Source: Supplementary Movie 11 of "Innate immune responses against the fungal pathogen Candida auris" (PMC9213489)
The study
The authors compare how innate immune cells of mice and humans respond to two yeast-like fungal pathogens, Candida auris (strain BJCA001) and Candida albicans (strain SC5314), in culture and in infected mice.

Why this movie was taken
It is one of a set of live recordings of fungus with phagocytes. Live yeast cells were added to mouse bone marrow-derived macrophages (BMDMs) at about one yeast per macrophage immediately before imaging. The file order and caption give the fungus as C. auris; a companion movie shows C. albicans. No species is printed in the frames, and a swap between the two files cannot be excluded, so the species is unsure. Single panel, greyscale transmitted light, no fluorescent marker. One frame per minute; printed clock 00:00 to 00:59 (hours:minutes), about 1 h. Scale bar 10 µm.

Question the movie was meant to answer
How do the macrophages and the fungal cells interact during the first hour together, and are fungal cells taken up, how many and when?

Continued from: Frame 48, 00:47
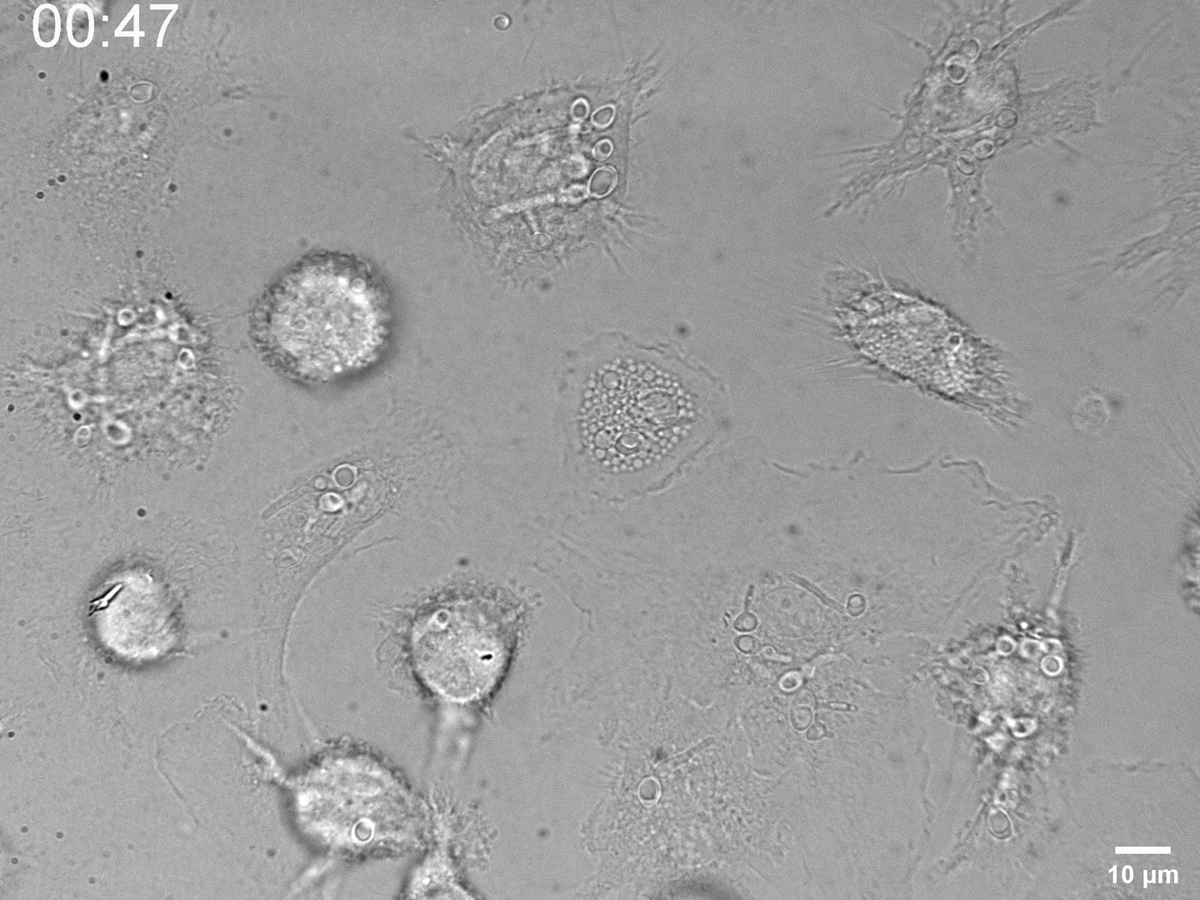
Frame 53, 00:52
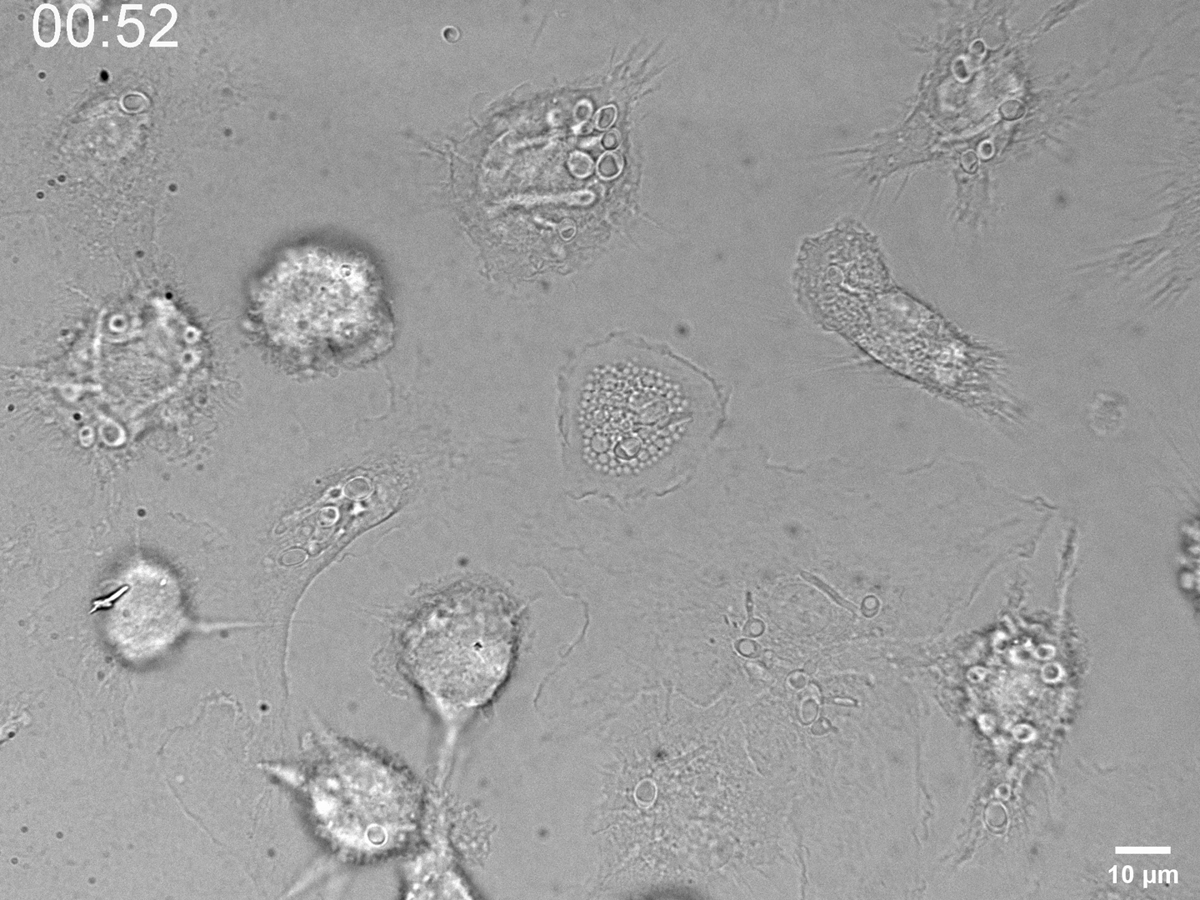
Macrophages are changing shape without clearly gaining a new catch. The spiky macrophage changes most: from 00:50 it replaces the spikes at one end with a smooth, rounded lobe about 10 µm across, as expected if branched actin takes over from bundled filopodia. A yeast lies at the base of this lobe with a narrow bright line, probably its germ tube, trailing toward the nucleus. Because yeasts sat at this end from the start, it is more likely an earlier catch than the one taken at the opposite end at 00:35. The rounded macrophage beside the granular cell pushes ruffles out on one side by 00:49, then on the opposite side by 00:52, suggesting unstable polarity.

The thin macrophage narrows, and an oval yeast-like body becomes clear in its rear from 00:48, perhaps a yeast already inside. The upper macrophage's lower yeast reappears, so its earlier loss was probably focus. There the mother yeast swings off the end of the long ridge at 00:52, leaving the ridge with a rounded, bud-like base a few micrometres away. Tube and bud thus still form one unit, but the mother may no longer be tightly joined.

A tube in the broadly spread macrophage stays straight and perhaps gains 1 µm, so confinement has not visibly destroyed it.

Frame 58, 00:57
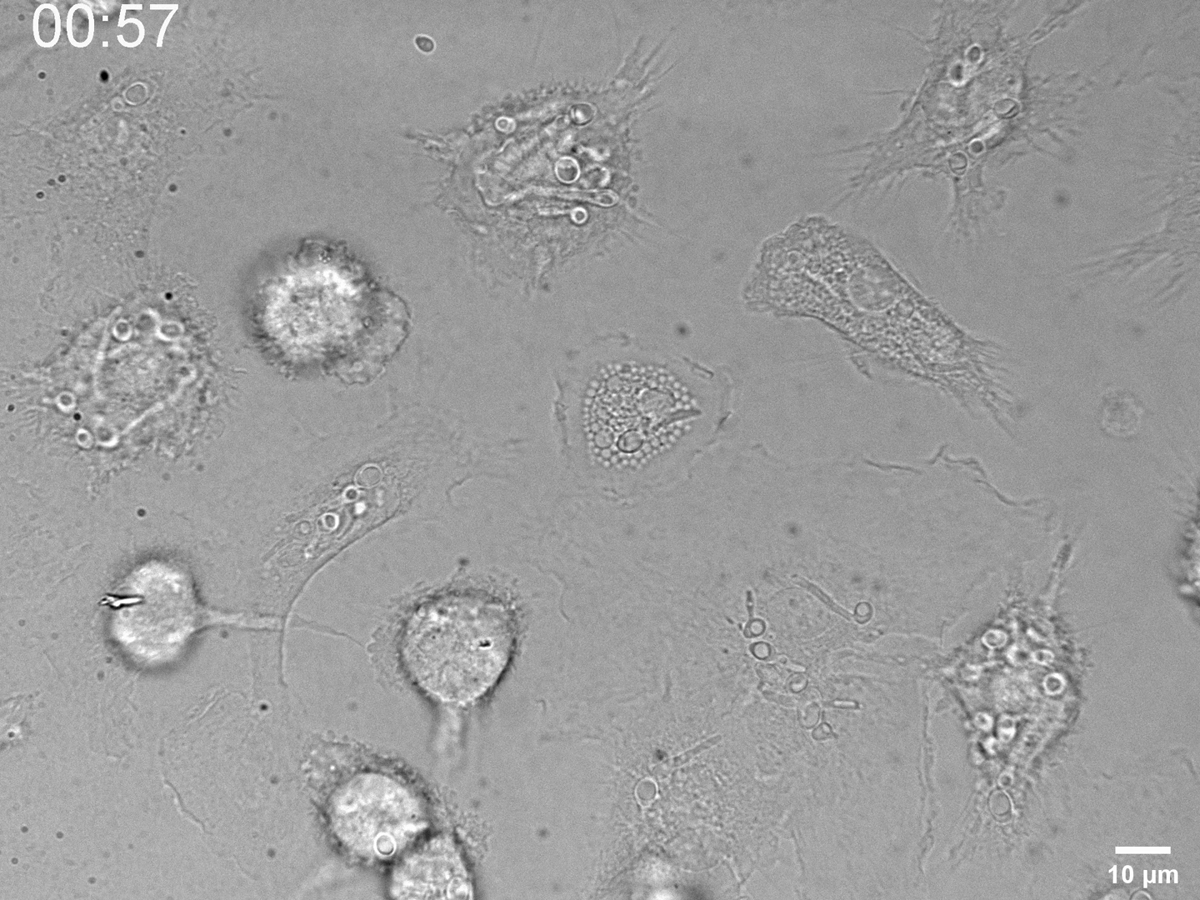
Macrophages keep moving their filamenting catches around, and one polarises as if to migrate. The spiky macrophage widens its rounded lobe into a broad, flat front that advances about 9 µm while its spiky rear stays anchored. This fits sustained branched-actin protrusion. It carries a yeast with a roughly 9 µm line, probably a germ tube, behind that front, while a second yeast-like ring stays on the rear side of the nucleus.

The upper macrophage disperses its yeast cluster, leaving one yeast about 14 µm away on the opposite side of the cell. Its long ridge still ends in the rounded bud, now clearly apart from the mother yeast. The granular macrophage's straight ridges again reach yeasts.

In the broadly spread macrophage, one tube gains perhaps 1 µm, so growth probably continues inside. The flat lower macrophage's yeast bears a straight, roughly 10 µm line with a small bud at its base. The line has been visible on and off since about 00:32, so it is a germ tube passing in and out of focus rather than anything formed in these minutes.

The rounded macrophage's ruffles subside, then it spreads a thin lobe without a clear catch. A free ovoid yeast still drifts above the upper macrophage.

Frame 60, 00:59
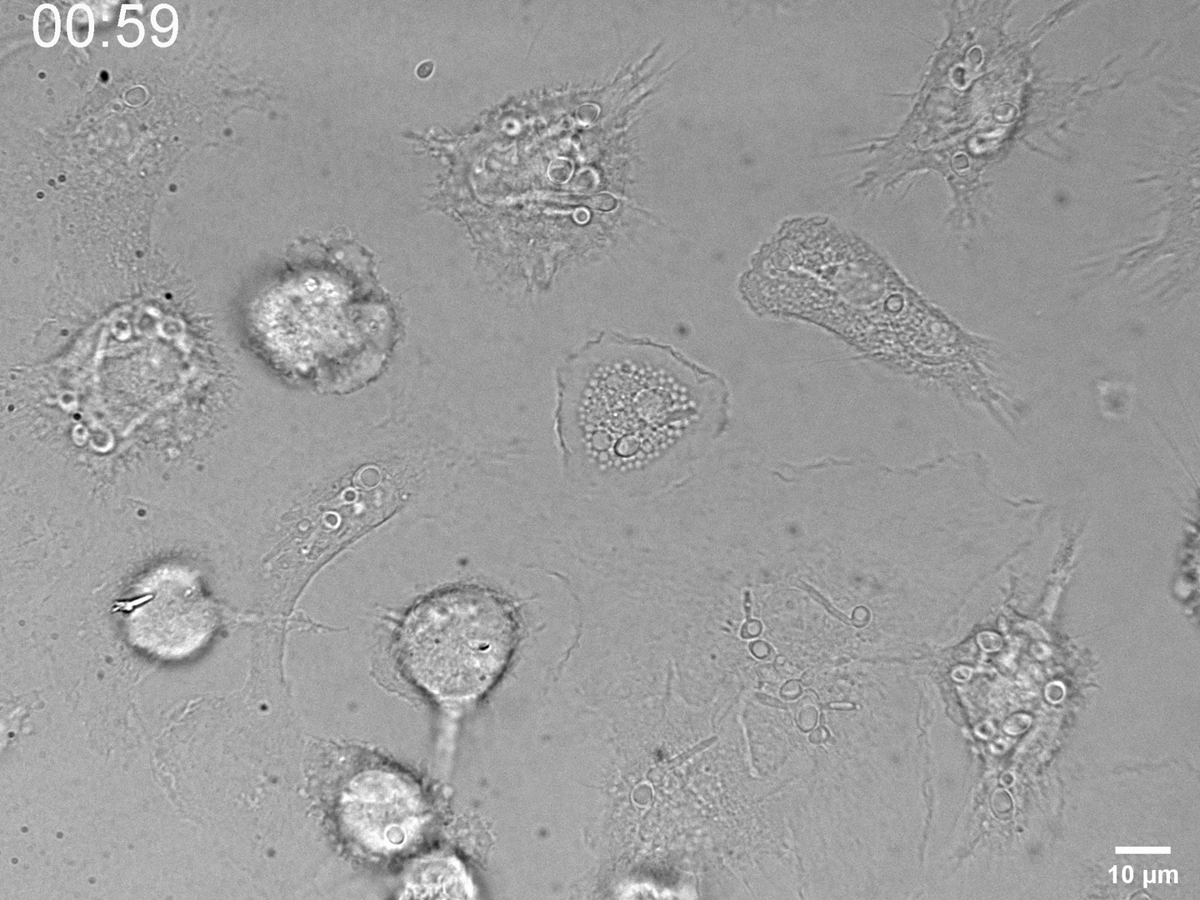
Macrophages end the hour still remodelling their edges, holding filamenting fungus without visible killing or lysis. The left rounded macrophage loses its long process's apparent contact with its neighbour by 00:58. The process ends frayed and a few micrometres short while the cell body shifts about 3 µm toward it, fitting adhesion release and contraction. The other rounded macrophage draws its side lobe in and ruffles at the top, still without stable polarity.

The spiky macrophage's front gains about 2 µm. The tube-bearing yeast behind its front and the ring about 20 µm further back, beyond the nucleus, are two separate yeasts that come in and out of focus, not one moving quickly.

The flat lower macrophage's straight line persists at the same length, fitting a germ tube. Uptake was thus early, repeated and often multiple per cell, though sealing stays unproven and one yeast remains free. Filamentation favours *C. albicans*, and the companion recordings agree. The file labelled *C. albicans* with these macrophages shows only budding chains through its whole hour. With HeLa cells the labels fit the biology: the *C. auris* file only buds and the *C. albicans* file forms hyphae. A swap of the macrophage files is therefore the likeliest reading, though strain identity is not shown.

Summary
Macrophages, which recognise fungal wall sugars through lectin receptors, reach out, wrap yeasts in actin-driven membrane and haul them inward. Some yeasts were probably inside at 00:00. By 00:02 a spacious loop had hauled one in, the upper cell had caught another, and the lower-left, lower-right and granular cells had each taken a pair. The lower-left cell probably took a second pair by 00:07, the thin cell at least the larger yeast of another by 00:12, and the right-edge cell one by 00:19. Flattening from 00:05 exposed several yeasts per cell.

The fungus responded by growing. The first bumps showed at 00:05, and narrow projections at 00:06–00:08, inside macrophages as well as outside. They were probable germ tubes by 00:12–00:17 and reached 7–8 µm on a free yeast at 00:24. Between 00:32 and 00:35 macrophages apparently captured both tube-bearing yeasts near the spiky cell, then moved them inward. Captured tubes kept lengthening for much of the hour. Through 00:59 macrophages rounded, ruffled, spread and rearranged their catches, probably by motors and contraction, without visible lysis, expulsion or fungal destruction.

The filamentation favours *C. albicans* over the listed *C. auris*. A tested *C. auris* strain stayed unfilamented in hypha-inducing conditions, including serum (PMC7067593). The companion movie labelled *C. albicans* shows only budding chains with few taken up. The human macrophage pair shows the same reversal, germ tubes in the file labelled *C. auris* and budding in the other. With HeLa cells the labels match the biology. A swap of the macrophage files is likely but not proved.

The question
Partly answered. Uptake very probably occurs, early and repeatedly. About thirteen or fourteen yeast cells, counting mother and bud separately, seem to be captured after filming starts, most of them by 00:12 and the rest by 00:19 and 00:35. Many more lie within macrophage outlines, about nine in the granular cell (00:08) and at least five in the broadly spread cell (00:24). Some were probably taken before 00:00, and some outlines are buds. Frames 00:00, 00:02, 00:05, 00:12, 00:24, 00:35 and 00:59 show the progression. An exact count fails because no label separates enclosed from attached yeasts, focus varies, and cells drift through. The timing should not be assigned to *C. auris*; if the files are swapped, it describes *C. albicans*.

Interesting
1. Capture does not visibly slow tube growth. In the granular cell, one bud and its tube, followed without a break, grew from about 5 µm (00:08) to 16 µm (00:29) and about 18 µm (00:44), near 0.3 µm per minute. Free tubes grew at about 0.25–0.35 µm per minute. Moderate confidence, since membrane and overlap blur the ends. *C. albicans* is known to start hyphae in acidic phagosomes and later distend and rupture them (PMC6134096). Image a fungal wall dye with a phagosome-membrane marker, and sequence the strain.

2. Delay before uptake varies widely. Pairs were wrapped within a minute or two, yet the right-edge yeast stayed attached from 00:00 to 00:17 before engulfment. The yeast by the spiky cell sat about 1–2 µm from its edge from about 00:20 to 00:33, then was sleeved within a minute. Elsewhere 98% of *C. albicans* yeasts were engulfed within 15 minutes of contact (PMC3305454). Both slow yeasts had projections by then, so newly exposed ligand might have triggered uptake, but fast captures needed no tube, and firm contact may simply have come late. Moderate confidence in the delay, low in the cause. Test dectin-blocked macrophages, non-filamenting mutants and β-glucan staining.

3. Fungal load is very uneven despite about one yeast per macrophage: some cells hold many, while the ruffling rounded cell shows no clear catch. Capture capacity may differ, or local encounters and thickness may mislead. Moderate confidence. Use inside/outside staining and three-dimensional tracking, comparing receptor levels with contacts.

